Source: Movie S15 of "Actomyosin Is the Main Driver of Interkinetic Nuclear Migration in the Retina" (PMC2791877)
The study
The authors film nuclei in the retinal neuroepithelium of living zebrafish embryos. The cells are elongated and span the epithelium from its apical surface to its basal lamina, and their nuclei change position along this axis during the cell cycle. The authors test what microtubules, actin and myosin contribute to these movements.

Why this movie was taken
It is part of the description of where actin and myosin are in these cells. The embryo is a control (no inhibitor), 28 hpf. Nuclei are labelled with H2B-RFP (red). Green is MRLC2 T18DS19D-GFP, a constitutively activated myosin II regulatory light chain. In vivo confocal time-lapse, single panel, one frame every 2 min for 90 min, with the clock printed in minutes. A pink dot marks one nucleus chosen by the authors; arrows, where present, mark GFP signal they followed. No scale bar is visible in the first and last frames. The caption does not state the orientation; apical is probably up. The yellow object at the right edge is not explained.

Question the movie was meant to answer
Where is the activated myosin light chain in these cells relative to the nuclei, and how do both change over time?

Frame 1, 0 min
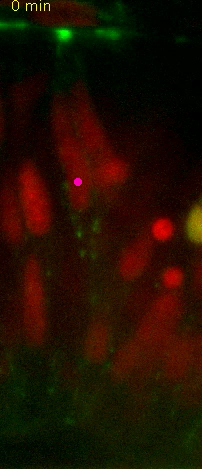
The retinal neuroepithelium is a sheet of slender progenitors, each reaching from the apical surface to the basal lamina. In this tissue, nuclei typically move apically to divide and spread basally afterward, which packs many progenitors under a limited apical surface. Myosin II could squeeze or pull a nucleus by contracting actin. The MRLC2 T18DS19D-GFP mimics the phosphorylated, active light chain, so it shows where that form gathers, but not where the cell's own kinases act or how much force is produced.

The nuclei, marked by H2B-RFP, sit at several depths, as expected of progenitors out of step in the cell cycle. Most are smooth and elongated along the cell axis, including the dotted one, so they are probably in interphase; no clear mitotic figure is visible. Activated light chain is strongest along the presumed apical border, probably in the junctional actomyosin belts. A faintly labelled process leads from its brightest spot toward the dotted nucleus, while small puncta lie beside and just basal to that nucleus, where contraction could push it apically. One frame cannot show that, nor which cell owns the puncta. Weaker signal lies basally. Two compact, bright chromatin spheres deep in the epithelium are probably pyknotic, since divisions here normally occur apically.

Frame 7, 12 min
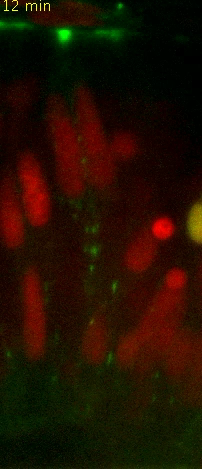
The progenitors have begun to shift their nuclei individually: the nucleus dotted at the start has drawn its basal end apically by roughly a sixth of its length, nearly all of it in the first 8–10 min, while its apical tip has barely advanced, so it is shorter. Part of this may be its thin basal tip leaving the plane. A rounder neighbour moved further apically, and a deeper nucleus drifted basally. With the apical border and pyknotic spheres nearly stationary, these opposing movements are not whole-tissue drift.

Activated light chain persists basal to the dotted nucleus. Its puncta are still two loose, dim rows while the basal end retracts, and only then regroup into a narrower column, with others appearing between the two apical nuclei. This retraction therefore did not need a compact, bright accumulation behind the nucleus. If the rows mark opposite sides of one basal process, their convergence could reflect actomyosin narrowing it behind the nucleus. Turnover of puncta, or their belonging to two adjacent cells, would look similar without membrane labelling. The strong apical pool hardly changes, as expected of a stable junctional belt, so the remodelling here is mainly in the cell bodies and basal processes.

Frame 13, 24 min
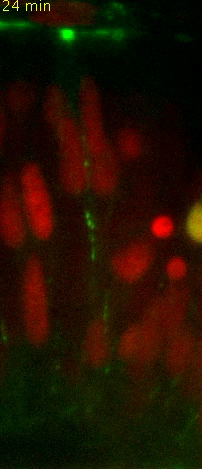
Activated myosin is building up as well as tightening basal to the dotted nucleus, without yet moving it clearly. The signal in the puncta rises about threefold between 12 and 16 min while the apical band stays constant, so the gain is local. The two rows then draw into a narrow, nearly continuous file about half as wide by 24 min, probably in the basal process, as the signal eases by about a third. The authors dot this nucleus and point to the file at 18 min, which favours it as the owner. Such convergence makes random turnover less likely and fits actomyosin constricting the process. Yet the nucleus's basal end holds its depth even at peak myosin, so the strand may be building tension or restraining backward slip rather than pushing. The adjoining nucleus, whose basal end also reaches the strand, stretches into a thin apical tip, so its ownership is not excluded.

Elsewhere, a bright nucleus slides basally while a deeper one in the same region rises without a comparable strand behind it, so visible accumulation does not accompany every apical shift. A deep nucleus beside a pyknotic sphere broadens and tilts, perhaps deformed by crowding. The apical myosin pool remains stable.

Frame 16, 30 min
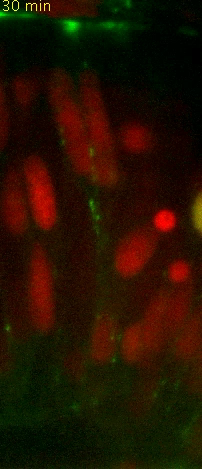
Activated myosin is now leaving the basal part of the strand while persisting closer to the paired apical nuclei. Through 28 min a punctum still marks its basal end; by 30 min this is almost lost and a shorter file remains, with faint signal continuing below. The process could be contracting toward the nucleus, or its basal myosin could be disassembling or slipping out of focus.

Most nuclei rise together with the apical border, so that shared movement is tissue or stage drift. Beyond it, the paired nucleus farther from the pyknotic spheres draws its basal end apically by about a tenth of its length, mostly by 28 min, whereas its partner's stays roughly level with the drift. The strand dims by about a quarter over those minutes and does not keep up, so the gap behind the nucleus widens slightly. A push from behind would then have to come from tension already built, and overlap still blurs the nuclear ends.

Puncta now line the contact between the pair and the first nucleus's opposite flank, probably along cortex squeezed beside the nuclei. Another thin myosin file, beside a deep nucleus, breaks into dots without that nucleus advancing apically, so myosin remodelling alone does not predict movement.

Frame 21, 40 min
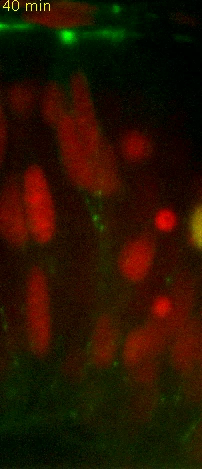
Activated myosin is fading from a bright file into a looser, funnel-like set of puncta against the paired nuclei's basal ends. By 40 min, two short rows begin at those ends and converge basally, as if the cortex tapers from the nuclear bulge into the process. This arrangement, with puncta earlier flanking the nucleus farther from the pyknotic spheres, makes that nucleus the likelier owner.

No push is evident: the apical border shifts basally after 34 min, and the nuclei's basal ends largely follow it. Only the partner's apical tip gains on the border, stretching that nucleus, so the myosin may be shaping or holding. The strand's dim basal end reappears around 34–36 min, so the earlier loss was partly flicker or focus rather than steady contraction.

The deeper pyknotic sphere and a distant elongated nucleus move basally beyond this drift. The tilted nucleus turns more upright and rounder, perhaps as crowding eases or its plane changes. A faint punctum trails the moving sphere apically; whether it acts on the sphere is unknown.

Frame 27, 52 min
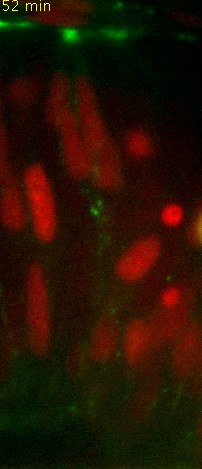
The paired nucleus farther from the pyknotic spheres again draws its basal end apically, by nearly a tenth of its length and mostly after 48 min, while the apical border barely shifts. Like its earlier retractions this is a brief step after a pause, not steady travel. Its partner's basal end advances less and its apical tip slips back, reversing the earlier stretch. Activated myosin in the funnel basal to the first nucleus brightens by about half between 40 and 44 min, before this step, then gathers into a compact cluster by 50–52 min. The order fits actomyosin narrowing the process behind the nucleus, but the gap between them widens as the nucleus moves, so the visible puncta are not pressing directly on it. Myosin also lines the contact between the pair, so lateral cortical squeezing is possible.

A nucleus in the lateral group also withdraws its basal end apically without a visible strand, by another mechanism or by leaving the plane. The tilted nucleus elongates and leans again, so its earlier rounding was temporary. The punctum beside the deeper pyknotic sphere stays put while that sphere drops, then rises, arguing against a fixed link between them.

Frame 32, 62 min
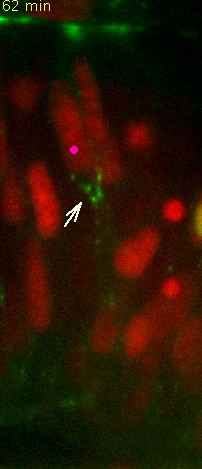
Activated myosin roughly doubles and gathers into a cup against the paired nucleus farther from the pyknotic spheres. The rest of the field brightens by only about 5% over the same minutes, so this is mostly local recruitment or clustering. The authors' dot and arrow connect nucleus and cup, supporting that nucleus as the strand's likely owner. Between 52 and 62 min the compact cluster moves apically faster than the border drifts and spreads into two arms reaching the nucleus's basal end, closing the gap noted earlier. Actomyosin is therefore well placed to constrict the cell just behind the nucleus, while the process farther basally keeps only sparse puncta.

Net pushing remains unproven: despite twice the myosin, this nucleus's basal end rises only about as much as the drift, while its apical tip retracts, leaving it shorter and broader. It may be rounding, or an overlapping nucleus may have left the plane. Its partner's apical tip advances instead.

A deep, elongated nucleus in the lateral group rises well beyond the drift, both ends together, without a visible myosin cup. The tilted nucleus becomes notched after 56 min, probably deformed by an unlabelled neighbour.

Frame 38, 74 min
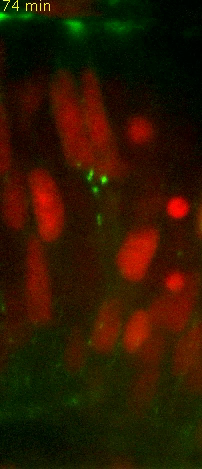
The paired nucleus farther from the pyknotic spheres now extends apically ahead of its myosin cup. Its apical tip advances, mainly before 70 min, by more than the small drift of the border. Its overlapped basal end only keeps level with that drift, so the nucleus lengthens again and the earlier hint of rounding was not the start of mitosis.

Activated myosin stays just basal to it: the cup's vertex climbs and its arms condense into a few bright foci. Fainter reporter now outlines both cells of the pair, along their outer flanks and their shared contact. The first nucleus's outer flank and the contact slope together onto the cup, so the cup probably sits where that cell narrows into its process. From 68 min, myosin also builds up below, forming a Y; its lowest punctum brightens almost in place. A dim nucleus comes into the plane beside this punctum from about 70 min, so it may belong to another cell. The cell may be narrowing at the nucleus–process junction, forcing the nucleus apically, but following or bracing it remains possible.

The partner's tip retracts after 70 min. A bright lateral nucleus moves basally, and the tilted nucleus loses its notch, showing that its deformation was reversible.

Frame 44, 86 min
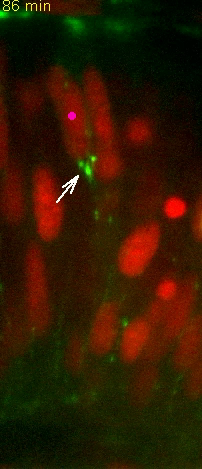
The paired nucleus farther from the pyknotic spheres keeps its activated myosin close behind as its basal end tapers and rises apically, mostly at 78–82 min. The loose foci join into a compact Y by 78–80 min, gain about a third in signal and climb steadily, well beyond the border's small late shift, while the lowest punctum stays almost in place. The contractile site therefore seems to travel with the nucleus–process junction. The partner's basal lobe remains level as the cluster climbs past it; it brightens beyond a narrow waist, so it is either pinched or a second nucleus. With the authors' dot and arrow, this strengthens the first nucleus's claim to the myosin.

Pushing is plausible but unproven: the nucleus's apical tip slips back around 82–84 min and recovers by 86 min, so its two ends do not advance together. Myosin also builds along the contact between the pair from about 76–78 min, possibly cortex squeezing their sides. The apical band is now about a third dimmer than at the start while nuclei look brighter, so the plane has probably tilted.

The deep lateral nucleus that had risen drops back by about a fifth of its length between 80 and 84 min. A basal nucleus moves basally before a punctum appears at its apical side at 84 min, so that punctum is unlikely to have started the movement. The tilted nucleus briefly becomes teardrop-shaped, then recovers.

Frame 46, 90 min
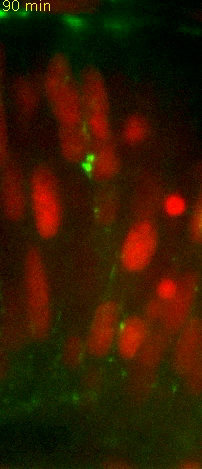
The dotted nucleus extends apically, mostly after 88 min, well beyond the border's small apical drift. Its basal end does not follow but becomes blunter and sits slightly deeper, so the taper at 86 min was transient or partly reflects overlap; a dimmer basal portion suggests a second nucleus may lie there.

Activated myosin compacts rather than advances: three foci become two tight clusters as one arm merges with the Y's centre, and their slight rise is no more than the drift. Myosin along the contact between the pair brightens instead, and a small focus lies on the nucleus's outer flank near its apical end from 86 min. Lateral squeezing or apical pulling therefore fits this last extension at least as well as tightening at the nucleus–process junction. The dim process punctum stays nearly in place, now against the flank of a dim nucleus.

The nucleus ends elongated and short of the apical surface, without visible mitosis. Activated myosin has repeatedly remodelled and stayed basal to a nucleus advancing in uneven steps, which supports, without proving, a push from behind. The tilted nucleus rounds and straightens again.

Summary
Retinal progenitors span the epithelium and shift their nuclei individually along its depth. Myosin II could move a nucleus by contracting cortical actin around the cell body or process. Activated light chain forms a band along the apical border, which dims by about a third after 50 min, probably as the plane tilts, and changing foci deeper down. At 0 min, dim scattered puncta lie basal to the dotted nucleus. They brighten about threefold between 12 and 16 min and form a narrow file by 24 min, probably in its basal process. The file loosens by 40 min, gathers into a compact cluster by 52 min, and doubles in signal as it closes on the nucleus as a cup at 62 min. By 90 min it is two tight clusters, several times brighter than at the start and well beyond the field's general brightening. Meanwhile the nucleus's basal end rises in steps, at about 0–8, 24–28, 48–52 and 78–82 min, totalling roughly a third or more of its length beyond tissue drift. It ends elongated and short of the apical surface, without visible mitosis. Other nuclei rise, sink or bend, mostly without comparable myosin nearby.

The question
The movie answers the localization question well, but the mechanism only partly. Activated light chain is concentrated apically and, beside the dotted nucleus, mainly just basal to it (0, 24, 52, 74 and 90 min), with weaker signal along the contact with its neighbour. It changes from scattered puncta to a file, then to compact foci that climb with the nucleus, while a dimmer punctum stays nearly in place at 74–90 min and may belong to another cell. Late in the movie faint reporter outlines both paired cells, and the dotted cell's outline tapers onto the cluster, which together with the authors' marks makes it the likely owner.

This fits actomyosin constricting the cell behind the nucleus and pushing it apically. Pushing remains unproven: the first retraction comes before the myosin compacts, the nucleus pauses at the 16–20 min peak and at the 52–62 min doubling, only one nucleus shows this clearly, and nothing is inhibited. The advance is also slow. In the study's control Movie S1, a nucleus that then divides covers about two of its own lengths in some 25 min, so this is probably not that rapid pre-mitotic run. The reporter mimics activation rather than reporting endogenous phosphorylation.

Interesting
1. A deep lateral nucleus rises by about a quarter of its length between 52 and 80 min, then drops back almost fully, relative to the apical border, mostly by 84 min, without a visible myosin cup. Crowding by neighbours, microtubule motors or weak, out-of-plane myosin could explain this; basal movements in zebrafish neuroepithelia are known to be less directional and partly passive (PMC4309187). I am fairly sure of the movement, unsure of the cause. Mosaic membrane labelling, volumetric imaging and selective motor inhibition would help separate these.

2. The tilted nucleus beside the pyknotic spheres repeatedly bends, rounds and recovers, suggesting a compliant nucleus squeezed by neighbours. Shape change is clear, though it also brightens almost twofold, so rotation or a shift through the plane could contribute. Three-dimensional imaging with a lamin and membrane marker, then altering lamin levels, would test it.

3. The two compact chromatin spheres persist for 90 min, and the deeper one moves both ways. If they are pyknotic, dead-cell remnants clear slowly and are carried by surrounding cells. That identity is probable, not shown; similar bright bodies appear in the study's other films. Annexin V or a caspase reporter, with labelled phagocytes and neighbouring membranes, would test death, clearance and passive transport.

